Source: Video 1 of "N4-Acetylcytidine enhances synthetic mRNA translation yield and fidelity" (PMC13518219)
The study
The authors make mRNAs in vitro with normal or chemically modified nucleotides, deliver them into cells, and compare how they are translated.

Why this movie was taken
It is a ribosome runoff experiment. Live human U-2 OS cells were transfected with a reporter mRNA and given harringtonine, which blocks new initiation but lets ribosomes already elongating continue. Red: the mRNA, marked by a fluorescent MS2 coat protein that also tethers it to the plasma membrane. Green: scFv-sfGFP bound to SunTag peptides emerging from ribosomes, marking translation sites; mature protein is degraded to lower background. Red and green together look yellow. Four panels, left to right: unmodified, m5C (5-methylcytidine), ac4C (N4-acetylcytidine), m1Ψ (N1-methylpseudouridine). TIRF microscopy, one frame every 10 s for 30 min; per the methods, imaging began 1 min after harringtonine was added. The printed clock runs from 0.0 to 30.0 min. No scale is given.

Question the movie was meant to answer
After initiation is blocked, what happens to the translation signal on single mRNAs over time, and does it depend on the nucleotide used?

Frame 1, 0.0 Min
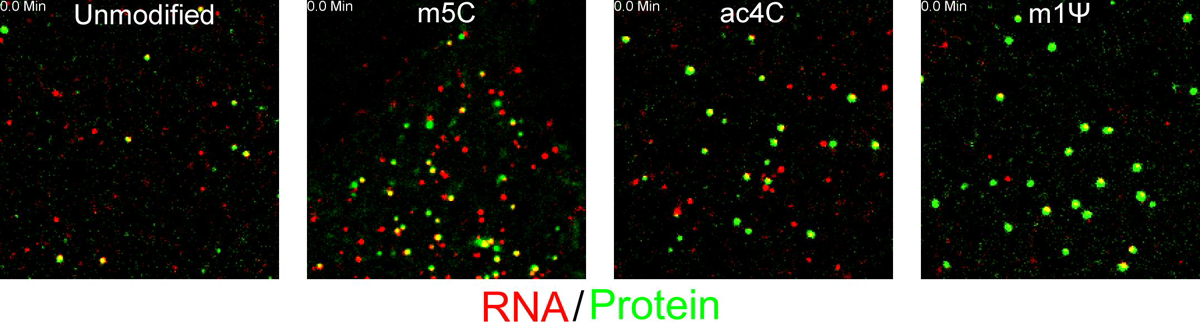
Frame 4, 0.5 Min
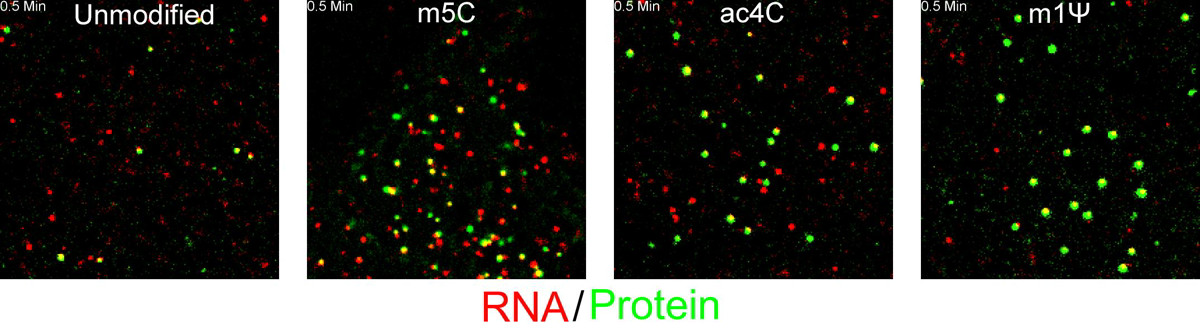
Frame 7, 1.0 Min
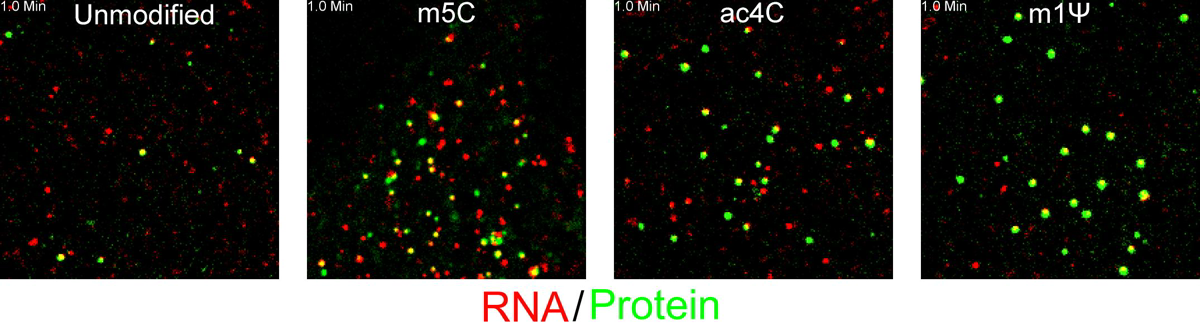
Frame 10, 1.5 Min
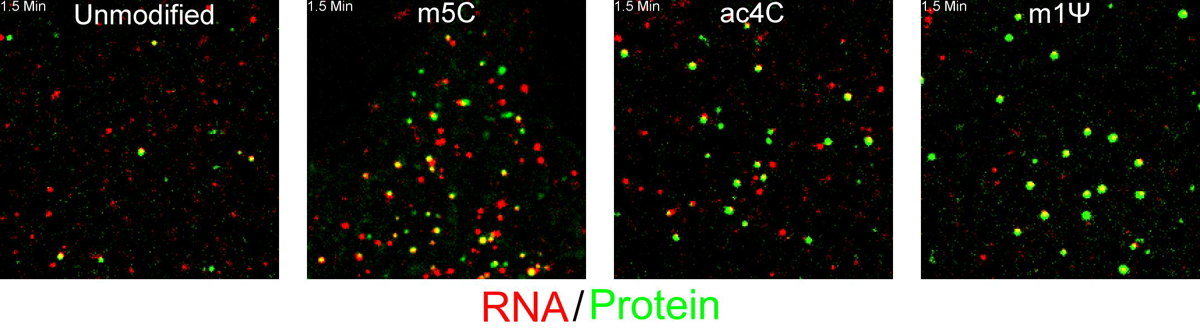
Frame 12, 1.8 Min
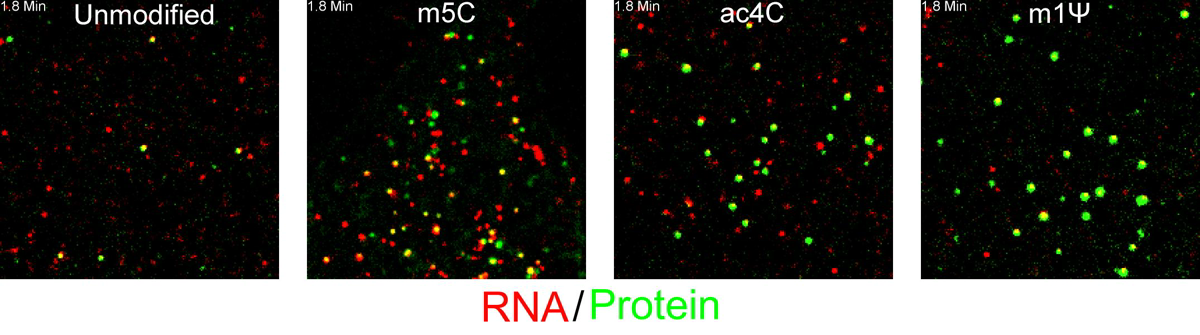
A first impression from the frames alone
One m1Ψ polysome keeps its nascent chains for 30 min and looks larger late than at the start. Seen: the upper central m1Ψ site stays loaded throughout, looks larger from about 12-13 min than in the first frames, dips briefly near 28.7 min and is bright again at 30 min. Neighbouring m1Ψ mRNAs empty or shrink. A corner site also persists. Inference: permanent stalling, a very slow queue, chains still gaining epitopes, joining of two loaded mRNAs, or escape from the initiation block. A rise cannot come from ordinary runoff of a fully exposed array. Movement toward the membrane is a plain alternative.

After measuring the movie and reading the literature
One m1Ψ mRNA stays loaded for 30 minutes
After new translation was blocked, 1 of about 29 m1Ψ messenger RNA spots in one cell kept about its starting amount of growing protein for 30 minutes while the others lost theirs; it swelled only for short spells, and the likely reason, stalled ribosomes, was not tested here.

The tests that would decide the cause cannot be run on this file: puromycin, raw intensities, coat-protein counting and z-imaging are absent. The one test available, whether red and green rise in proportion, came out against a simple depth change (green 2.1x, red 0.95x, or about 1.4x relative to other fading sites). Clipped green and similarly poor proportion in other tracks make it indecisive.

What is seen is narrower. An mRNA whose ribosomes run off should lose its nascent chains and so its SunTag light. In one m1Ψ cell, 1 of 29 green spots present in frame 1 keeps its size to the end. This upper central site was followed in every frame, with no other long track within 15 px. Its half-level area was 56 px at the start and 54 px at the end, while the five other starting tracks followed that far ended at 0.15-0.64 of their size. Some tracks that stop earlier are broken links rather than emptied mRNAs, but in nearly every late frame only this spot remains as large as the typical starting spots.

Growth is only partly as described. The spot enlarges at about 5-7.5 min and again at about 12.5-15 min, then returns to its starting size; the last 20 frames do not differ from the first 20. The dip at 28.7 min is real. Other sites brighten for spells too. The corner site shrinks to about a third and wanders over the panel edge, so it is not a second case.

A swelling that reverses is hard to read as lasting epitope gain. Two joined mRNAs should double the red, which was not seen, though a merger is not excluded. Movement or turning in the shallow TIRF field is a plain account, but inferred.

Persistence is known. In Cell 2016, about 5-10% of tethered SunTag mRNAs stayed bright 15 min after harringtonine, most of them trackable beyond 40 min, and puromycin cleared the signal. A study with the SINAPs reporter found 10% resistant at 10 min and warned of depth-related brightness changes. One in 29 fits that class; it does not show that m1Ψ makes such mRNAs commoner.

The source pools such sites in survival curves, where anything above 10% of initial signal still counts. Its figures were unavailable; the supplements hold blots, gating and a checklist. In Video 3, 9 m1Ψ sites lasted to the end, 7 of them after ZNF598 knockdown, but all 9 dimmed, which speaks against full retention being common.

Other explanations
1. Still elongating, only very slowly: about 20%. For: m1Ψ median runoff 13.7 min. Against: no net loss in 30 min, while slow sites beside it and in Video 3 decline. Needs puromycin and longer imaging.
2. Joining of two loaded mRNAs, as cause of the 12.5-15 min spell: about 10%. For: about two-fold green rise at frames 75-77 and drop at frame 93; red about 1.4x relative to fading neighbours. Against: red does not double, the spot stays round, no long track within 15 px; small green puncta without clear red abut it (frames 72, 168). A close pair of other sites in this cell did not join.
3. Chains gaining epitopes: possible in the first minutes (N-terminal array); under 5% for the 12.5-15 min spell, which reverses to start size.
4. Continued initiation despite harringtonine: about 5%. It could give persistence with swings; most sites in the cell decline, but this mRNA was not tested.
5. Protein aggregate on or near the mRNA: about 3%; red stays with it.
6. Different mRNAs replacing each other: about 2%; 181 of 181 frames linked.
Rivals 2 and 3 concern swelling and can coexist with stalling.

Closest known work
NEAREST: PMC4889334 (opened), Cell 2016. Same: membrane-tethered SunTag mRNAs with harringtonine; about 5-10% stay bright at 15 min, 33 of 43 trackable >40 min, also with hippuristanol, cleared by puromycin; attributed to defective mRNA. Differs: cell-made mRNA, other tether. 
PMC12436648 (opened), EMBO J 2025. Same: SINAPs reporter in U-2 OS, TIRF, harringtonine; 10% of normal mRNAs resist runoff at 10 min, about 50% of these with ZNF598; warns that brightness varies with depth. Differs: cell-expressed, not m1Ψ IVT mRNA. 
PMC13518219 (source, opened): slow m1Ψ runoff and ZNF598 recruitment at population level. 
PMC13090027, PMC10764286, PMC13620113: search openings only.
LEFT AS NEW: only that 1 of about 29 m1Ψ spots in one cell shows no net loss; this falls at or below the published resistant fraction.

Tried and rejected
Net growth over the movie: rejected, last-20-frame area equals start. Corner site as a second full-retention case: rejected. Track swap: rejected. Repeated frames: none identical (minimum difference 2.0). Merger by doubled red: not seen. Uniqueness of brightening: rejected; (125,210) rose from 628 to 925, (201,267) from 759 to 972, (220,196) has a larger transient near 11 min. Treating an ended track as an emptied mRNA: rejected, (220,196) outlived its link, so an identity-free spot census was added. First automatic pass on Video 3 picked up scale bars and clock and was discarded, redone masked. First fixed-window corner track lost the spot; the linked track was used.

